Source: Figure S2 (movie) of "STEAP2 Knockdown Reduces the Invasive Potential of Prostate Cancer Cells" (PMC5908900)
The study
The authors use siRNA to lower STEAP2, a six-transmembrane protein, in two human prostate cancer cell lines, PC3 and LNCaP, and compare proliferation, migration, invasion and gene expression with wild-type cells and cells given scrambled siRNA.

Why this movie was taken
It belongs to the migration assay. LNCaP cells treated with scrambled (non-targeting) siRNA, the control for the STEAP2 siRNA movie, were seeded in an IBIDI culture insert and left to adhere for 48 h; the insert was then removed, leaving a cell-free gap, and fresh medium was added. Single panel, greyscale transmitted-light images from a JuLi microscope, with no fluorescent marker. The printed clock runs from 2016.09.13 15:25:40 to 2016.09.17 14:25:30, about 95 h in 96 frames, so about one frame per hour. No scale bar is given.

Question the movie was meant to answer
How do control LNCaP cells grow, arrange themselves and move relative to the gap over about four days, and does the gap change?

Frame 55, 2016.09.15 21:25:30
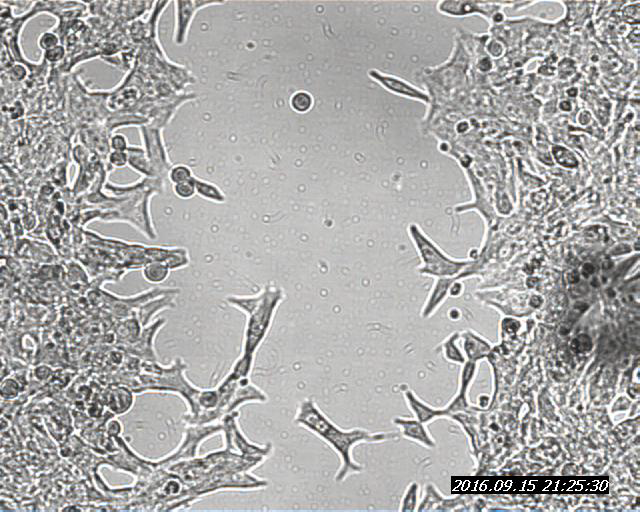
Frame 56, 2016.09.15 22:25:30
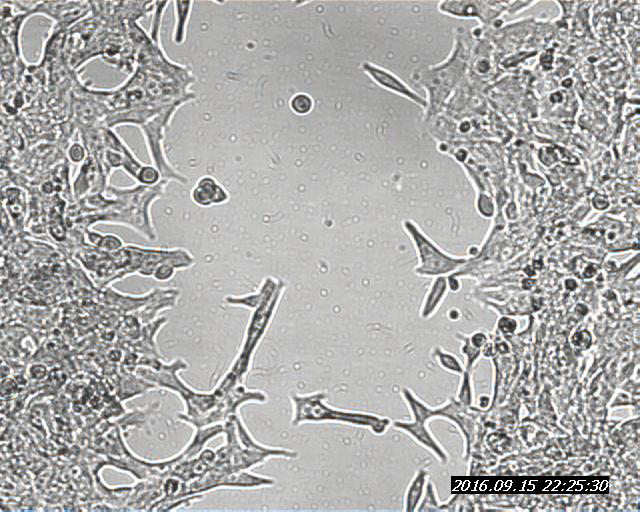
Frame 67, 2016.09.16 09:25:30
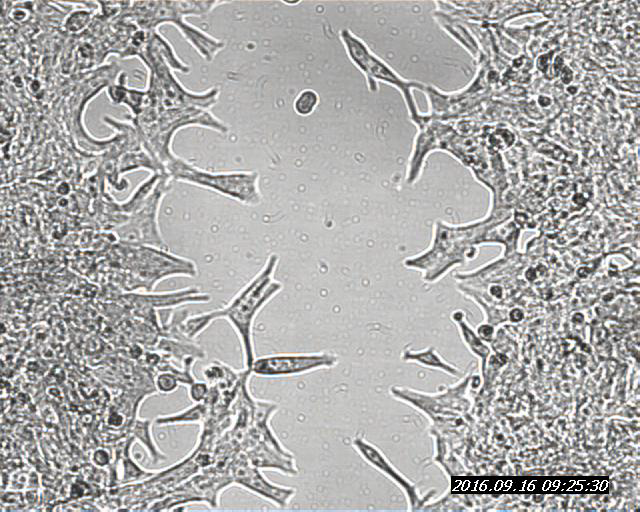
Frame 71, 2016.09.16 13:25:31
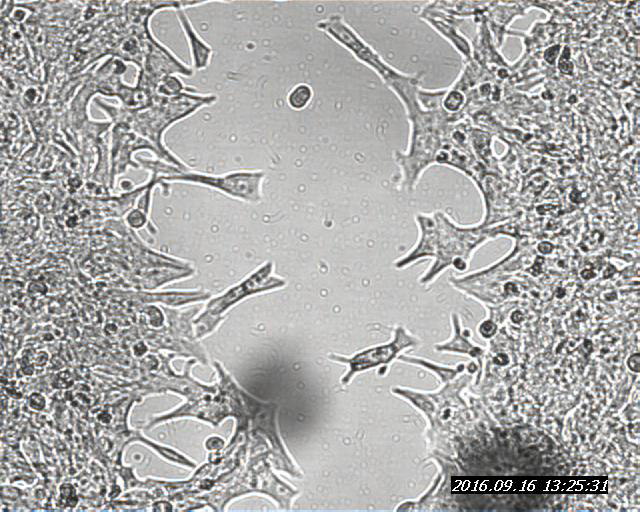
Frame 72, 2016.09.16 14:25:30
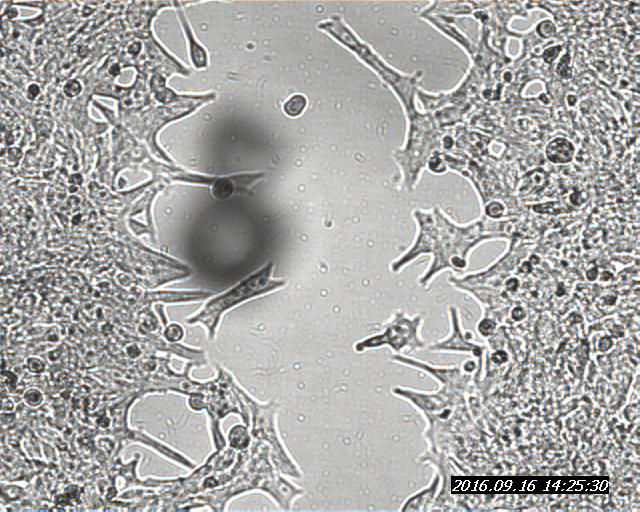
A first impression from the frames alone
A margin cell appears to reach a stationary particle, hold it, carry it inward and later leave it behind. Seen: a small dark round particle lies free on the substrate in front of this margin at frames 55-60, almost motionless. By frame 63 a thin process ends exactly on it, and the tip stays capped by the particle through at least frame 68. By frames 71-72 a similar body sits further back along the process. At frames 76-77 a dot lies on the strand, and by frame 79, after the strand has shifted, a dark dot lies free in the new hole, where it stays fixed to the last frame. Inference: the process captured debris or an apoptotic body, moved it rearward by retrograde flow or retraction, and released it without engulfing it. A second possibility is that the particle served as an anchor for the tip. The notes treat such bodies as debris or rounded cells. It is not certain that the dot is the same body throughout, especially between frames 68 and 79.

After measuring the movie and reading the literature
Cancer cell picks up, moves, then drops debris
A prostate cancer cell at the edge of a gap touches a small round particle with its arm, shifts it along its own surface for about nine hours without visibly swallowing it, and then pulls away and leaves it on the dish.

What moves the body, and what it is, cannot be tested in this movie: frames are an hour apart, with no marker and no scale bar. What can be tested is whether one body is taken up, shifted and left. It is, in one event.

Control LNCaP cells line a gap that they do not close, with dark round bodies among them. From frame 55 to 65 one such body lies free and almost still near (454,316). A thin process grows toward it, with tip and body separate at 62-65. The tip hooks on at 66 and is capped by the body at 67-68. At 69 the tip stands bare in the same place and the body sits about 18 px back. At 71 it is on the other side of the process. At 77 the cell draws away, and the body stays fixed from 78 to 96. Drift is under one pixel.

Identity was tested directly. The brightness profile before and after differs by 3.9 grey levels, against 14-51 for 8 of 8 other free bodies. No free body is left at the old site. Two jumps of 15-18 px within an hour, and a smaller, paler look during carriage, are the weak points. An earlier episode at the same spot, frames 43-55, could not be tied to this body: its frame 47 profile differs by 13.0.

How general is it? Of 8 contacted free bodies in the two movies, 2 show pick-up, shift and drop-off, and the second moved only about 8 px. Three are taken by a cell and lost, one rides a cell edge with fate unclear, and two barely move or do not move. Against contact as the only cause, two uncontacted bodies in the knockdown movie shift and leave. The simplest reading is non-specific sticking and passive shedding. Targeting, retrograde flow and failed engulfment are untested; the tip cap as the cell's own end is excluded, and an anchor role is unlikely.

The source paper does not mention it, although Figure 3A is frame 66 with the hooked body in view and Figure 2B shows the dropped dot. Supplementary Dataset 1 is about cell cycle.

The nearest opened paper shows amoebae that pick up, carry and lose microparticles, which later cells pick up. Sheets displace particles too large to take in, and edge-bound beads move rearward on actin flow. Only the cargo, native debris, and the cell type are new: a real but ordinary event.

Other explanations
1. Different bodies before and after (7%). Against: profile match, 8 of 8 others worse; continuous recovery at 76-78; no leftover body. For: two hourly jumps and a paler look while carried.
2. Tip cap is the cell's own rounded end. Excluded: separate in 62-65, bare tip at 69-70.
3. Drift by medium flow or loose settling (about 8% as main cause). For: two uncontacted bodies leave their place in MOESM3. Against: this body is still for 10 h before and 18 h after, and shifts only while touching a cell.
4. Aborted phagocytosis (15%, overlapping with the main reading): never seen enclosed, but a failed cup would not be resolved.
5. Particle as an anchor for the tip (5%): the tip persists and lengthens after the body leaves it, 69-73.
6. Camera drift or display artefact: excluded for position, drift under 1 px.

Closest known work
Nearest, opened: PMC6364505. Dictyostelium cells pick up and carry microparticles by non-specific adhesion; in some cases cells lost their cargo, which succeeding cells picked up. Same: pick-up, carriage, loss. Differs: amoebae, added beads, guided transport. Left as new: native debris and LNCaP margin cells only.
PMC5691206 (opened in passages): particles above about 5 um are not internalised by a spreading sheet and are pushed away. Same: large particles displaced without uptake. Differs: added beads, pushing.
PMC5299216 (opened in passages): beads at the fibroblast edge move rearward with actin flow. Same direction; coated beads, no later drop-off in the passages read.
PMC2518865 (abstract only): virus-like particles move along HeLa filopodia and retraction fibres; far smaller cargo.
PMC6689027 (abstract only): filopodia tips hold pulled beads.
PMC13522565 and PMC11390485 (abstracts only): epithelial clearing of apoptotic corpses, uptake rather than release.
In ten searches no retrieved paper describes LNCaP cells carrying and dropping debris.

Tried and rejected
Same body from frame 1: the free body at (413,296) is taken at frame 21, but its profile differs by 18.4. Same body in frames 43-54: same place at 47 and 55, but profile mismatch 13.0 and two or more bodies present, so not claimed. A left-margin tip cap at frame 63 lasts one frame and was not counted. MOESM3 (150,225) lies close to cells and could not be scored. Automatic MOESM3 tracking failed during contact, so only free positions were used. A strict blob detector missed the body while it touched the cell, so contact frames rely on seeded refinement checked by eye.

